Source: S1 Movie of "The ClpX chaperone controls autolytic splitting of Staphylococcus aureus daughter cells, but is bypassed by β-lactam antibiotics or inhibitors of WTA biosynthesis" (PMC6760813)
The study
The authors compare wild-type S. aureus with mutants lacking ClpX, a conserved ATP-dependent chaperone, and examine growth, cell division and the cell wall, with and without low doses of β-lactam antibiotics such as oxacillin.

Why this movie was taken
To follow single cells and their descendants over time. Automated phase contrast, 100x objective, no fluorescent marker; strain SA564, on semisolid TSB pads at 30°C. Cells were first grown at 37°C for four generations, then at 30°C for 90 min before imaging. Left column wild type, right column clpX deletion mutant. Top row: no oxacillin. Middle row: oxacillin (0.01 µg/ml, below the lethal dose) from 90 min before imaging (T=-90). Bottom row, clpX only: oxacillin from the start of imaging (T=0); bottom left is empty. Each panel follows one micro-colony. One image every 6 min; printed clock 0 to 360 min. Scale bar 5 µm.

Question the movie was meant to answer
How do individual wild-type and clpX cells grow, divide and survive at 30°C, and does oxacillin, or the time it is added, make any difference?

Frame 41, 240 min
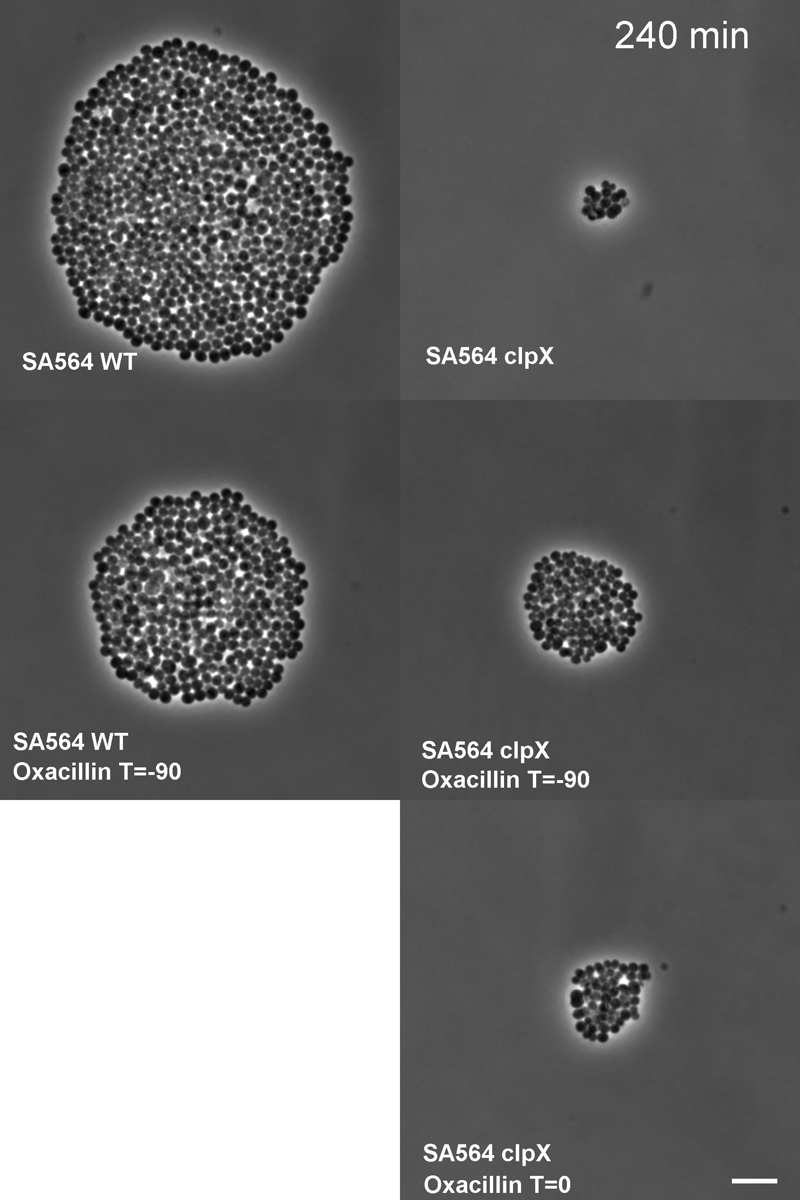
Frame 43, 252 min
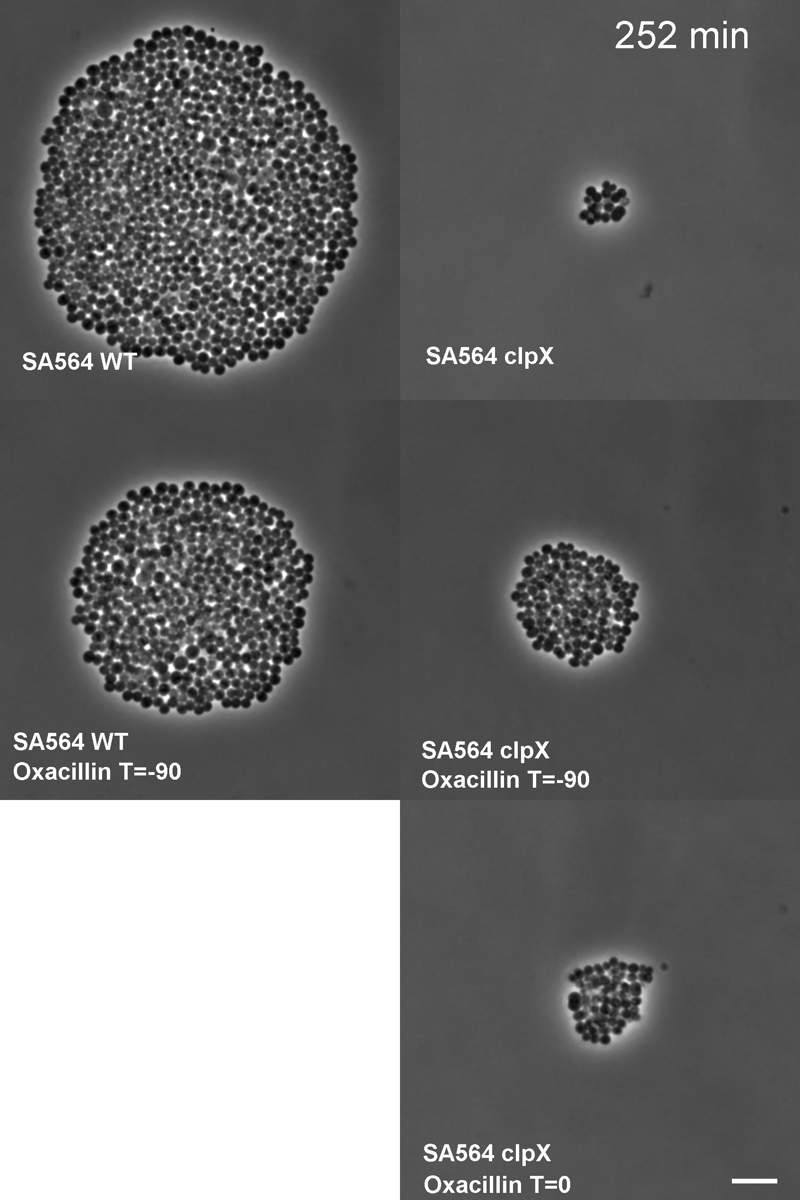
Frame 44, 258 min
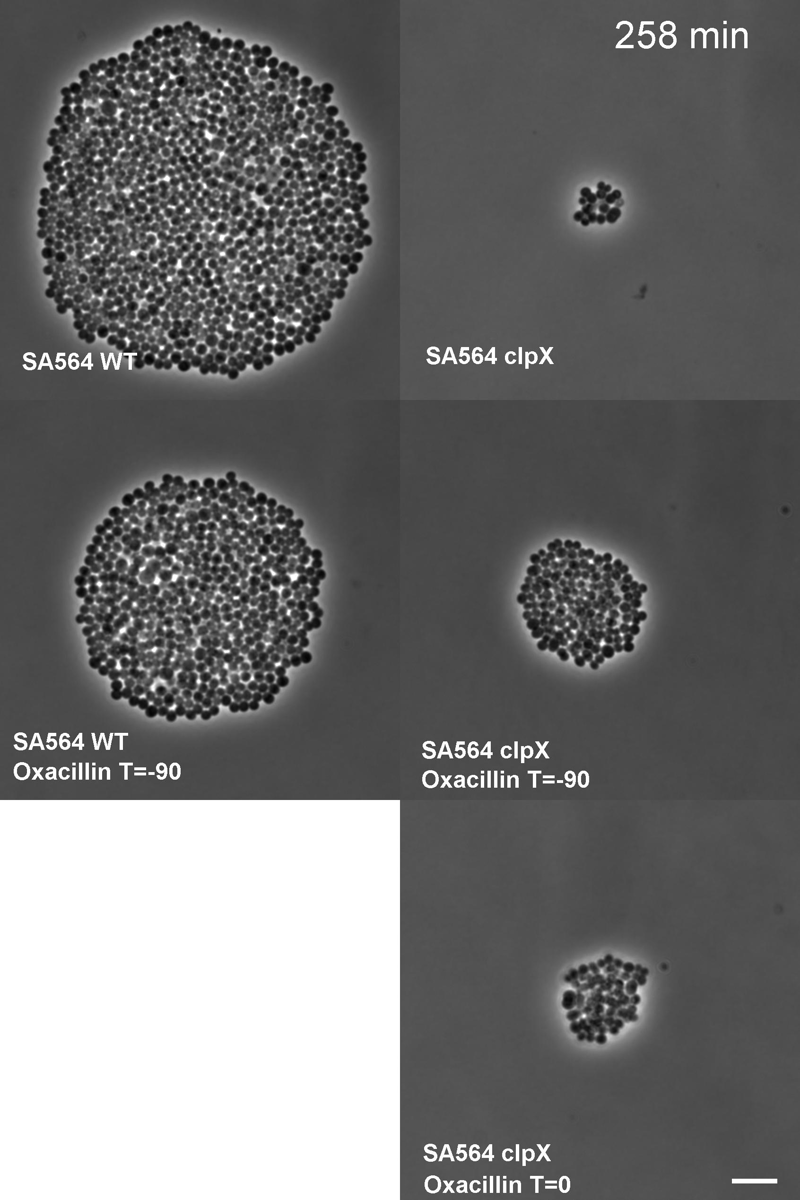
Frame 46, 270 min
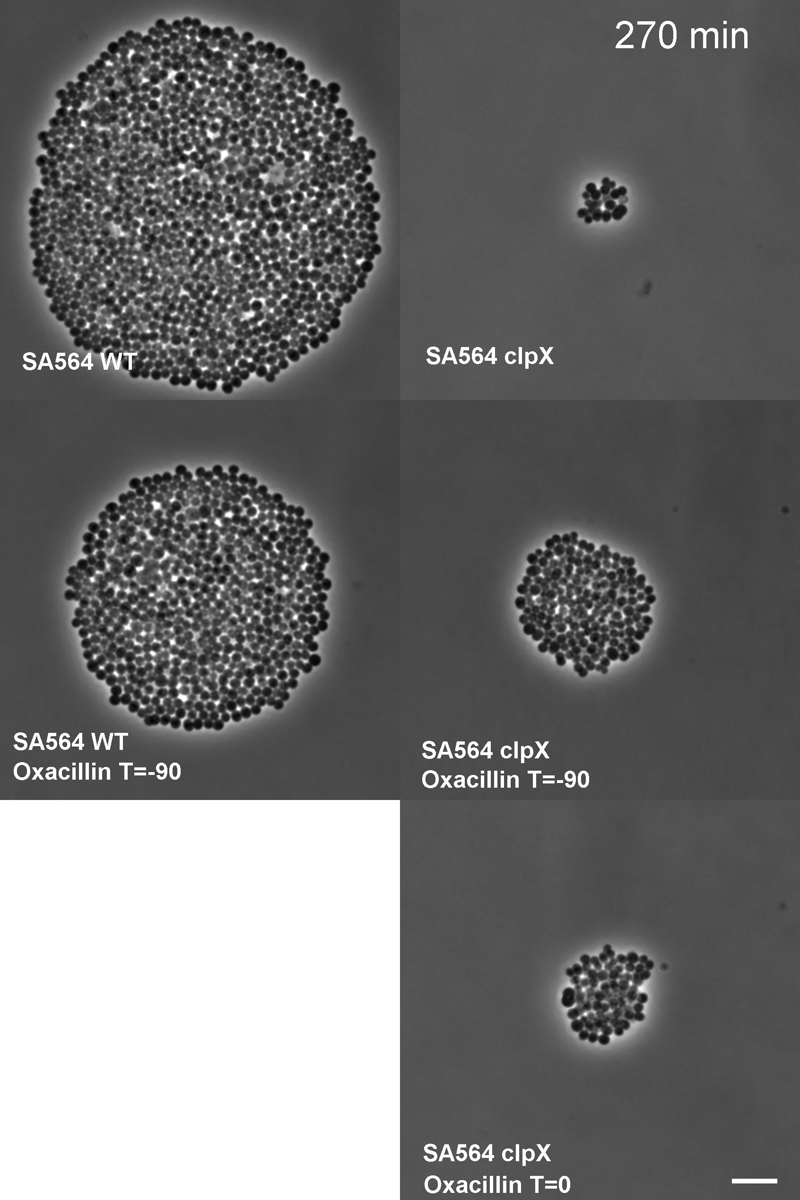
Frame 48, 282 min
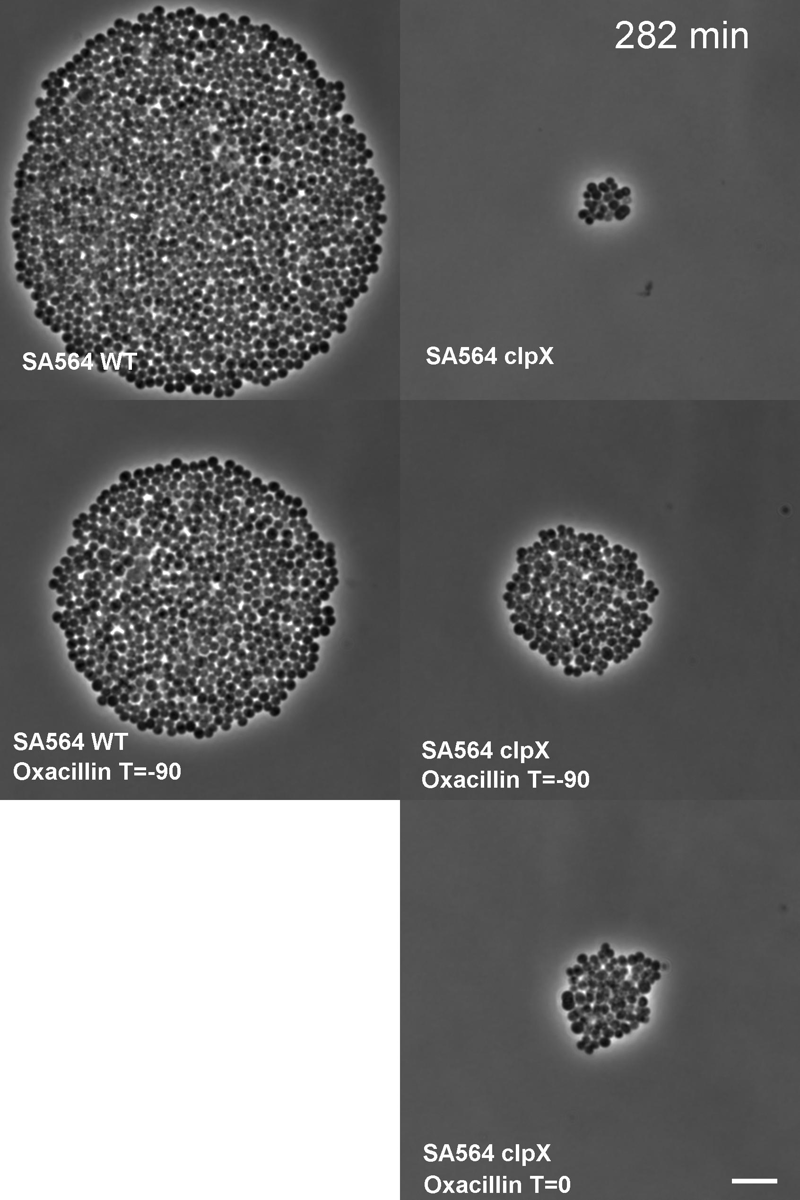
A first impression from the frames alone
A nearly stalled clpX lineage resumes division after about four hours without drug. Seen: the cluster goes from eight to about a dozen cocci by 66 min and barely gains until 240 min. It then spreads in steps (240-252, 330-348 min) and reaches about 30 dark cocci, despite a second sudden cell loss at 282 min. The new cells are small and separate, while the oblong cell and the ghosts stay as they were. Inference: a few cells may have escaped the block, by slow physiological adaptation to 30°C or by re-balancing autolysin and septum synthesis, and founded a dividing sub-lineage. Known: clpX mutants of S. aureus are cold-sensitive, and faster-growing suppressors have been reported. A mutation in so few cells is unlikely, so phenotypic escape is the better guess. Unstacking explains part of the gain but hardly more than a doubling.

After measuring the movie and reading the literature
Stalled mutant colony's "restart" is partly cells unstacking
One untreated clpX staphylococcus colony seems to stall and then restart, but much of the restart appears in sudden jumps that fit piled-up cells falling into view, the cells that had visibly stopped never divide again, and a modest true speed-up of other cells cannot be ruled out.

Without ClpX, S. aureus at 30°C splits daughters before the septum is complete; many cells stop or lyse. The first reader saw one untreated colony stall and restart, and proposed escape by a few cells.

What cannot be tested comes first: there is no focal stack, no second untreated SA564 clpX colony, and daughters cannot be followed through overlaps. Everything rests on one colony.

The plateau is in the pixels: dark area 438 px at 0 min, 737 at 90, 696 at 192, 1394 at 360. Visible recovery begins at 198-210 min. It is stepwise: five of 28 intervals hold 68% of the gain. The five largest hold 72%, where smooth growth plus noise would give at most 27-53%. Rises of 10-13% in 6 min would need wild-type pace from a colony averaging about 205 min per doubling. By eye 3 of 5 jumps are plain rearrangements; the other two could include births or refocusing.

One ring-shaped profile brightens from 60 to 204 min and at 210 two dark cells stand in its place; a true ghost pales in one frame at 108 min and never recovers. In the wild-type oxacillin panel about 4 of 5 such rings at 96 min have opened by 108. Rings can therefore be live cells seen one above another.

Whether unstacking explains the whole restart is not settled. Crediting all 225 px of the first three jumps to the plateau gives 317 min per doubling before and 281 after 192 min; crediting 139 px still leaves a speed-up, 566 then 227. Every eye count tried accelerates too, and growth between jumps is higher late (1.6 against -0.4 px/min, intervals overlapping). A modest real speed-up keeps about one chance in four.

Escape from visible arrest is not seen: 0 of 4 followable arrested sites yields separate daughters by 360 min, and new cells appear in at least three central or lower-left places. Adaptation, autolysin re-balancing and mutation are untested. The S2 clpX colony, another strain and FtsZ-tagged, shows no plateau.

The paper shows this colony in Fig 2A (N=27) and reports arrest, 16% lysis and 47±59 cells per colony, so slow mixed growth is already there; stall and restart are not discussed. Nearest other work is PMC4981727, on suppressors. One by-product: a white 'lysed' arrow at 120 min seems to mark the ring that later becomes two dark cells. That is one case and says nothing about the overall lysis rate.

Focal stacks over many untreated colonies would decide.

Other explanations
1. A real but modest speed-up in cells that were not visibly arrested (about 25%). For: eye counts, between-jump growth. Against: jump share, stacking. Lineage test could not be completed because daughters pass through overlaps.
2. Escape of visibly arrested cells, founding a sub-lineage (about 6%). Against: 0 of 4 followable arrested sites (upper-left doublet, small top pair, oblong cell, doublet released at 210) gives visible separate daughters by 360 min; new cells appear in at least three central and lower-left places (by eye). One or two hidden founders are not strictly excluded.
3. Genetic suppressor (about 3%). For: frequent at 30°C in SA564 clpX, many in ltaS. Against: growth stays far below wild type and the culture was kept at 37°C first. Not testable here.
4. Unstacking only, no late births (about 3%). Against: 27 living cells at the end against 12-13 at 66 min.
5. Focus or threshold (about 3%). Against: steps persist and appear at <55, <61 and <70; focus may add to the 354 step, since frame 59 is soft.

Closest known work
PMC6760813 (opened in passages) is nearest: same colony, reports arrest, lysis and widely variable small colonies. Left over: the stepwise time course and the ring that opens.
PMC4981727 (opened in passages): clpX cold sensitivity in all backgrounds and fast-growing ltaS suppressors at 30°C; plate and population scale, no within-colony restart in the passages read.
PMC8212132 (opened in passages): clpX growth defect as a drug screen; no single-cell restart found.
PMC6848492 (opened in passages): mentions a clpX ltaS/essC suppressor; no restart found.
PMC12755775, PMC12443321 (search abstracts only): Sle1 control.
One search on stacking in S. aureus micro-colonies gave no direct match.

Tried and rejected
Peak counting undercounts merged cells (5 against 8 at 0 min). Integrated darkness fails because stacked cells brighten. An automatic ring detector also marks gaps between cells, so ring numbers are by eye. Colony-area closing in dense wild-type panels is unreliable. The <40 threshold gives jump shares above 1 and was not used for shares. Full lineage tracking failed at overlaps. S2 area is contaminated late by the overlay and a neighbouring colony. My first version leaned on the 225 px correction alone; the sensitivity run weakened it and I lowered the probability.

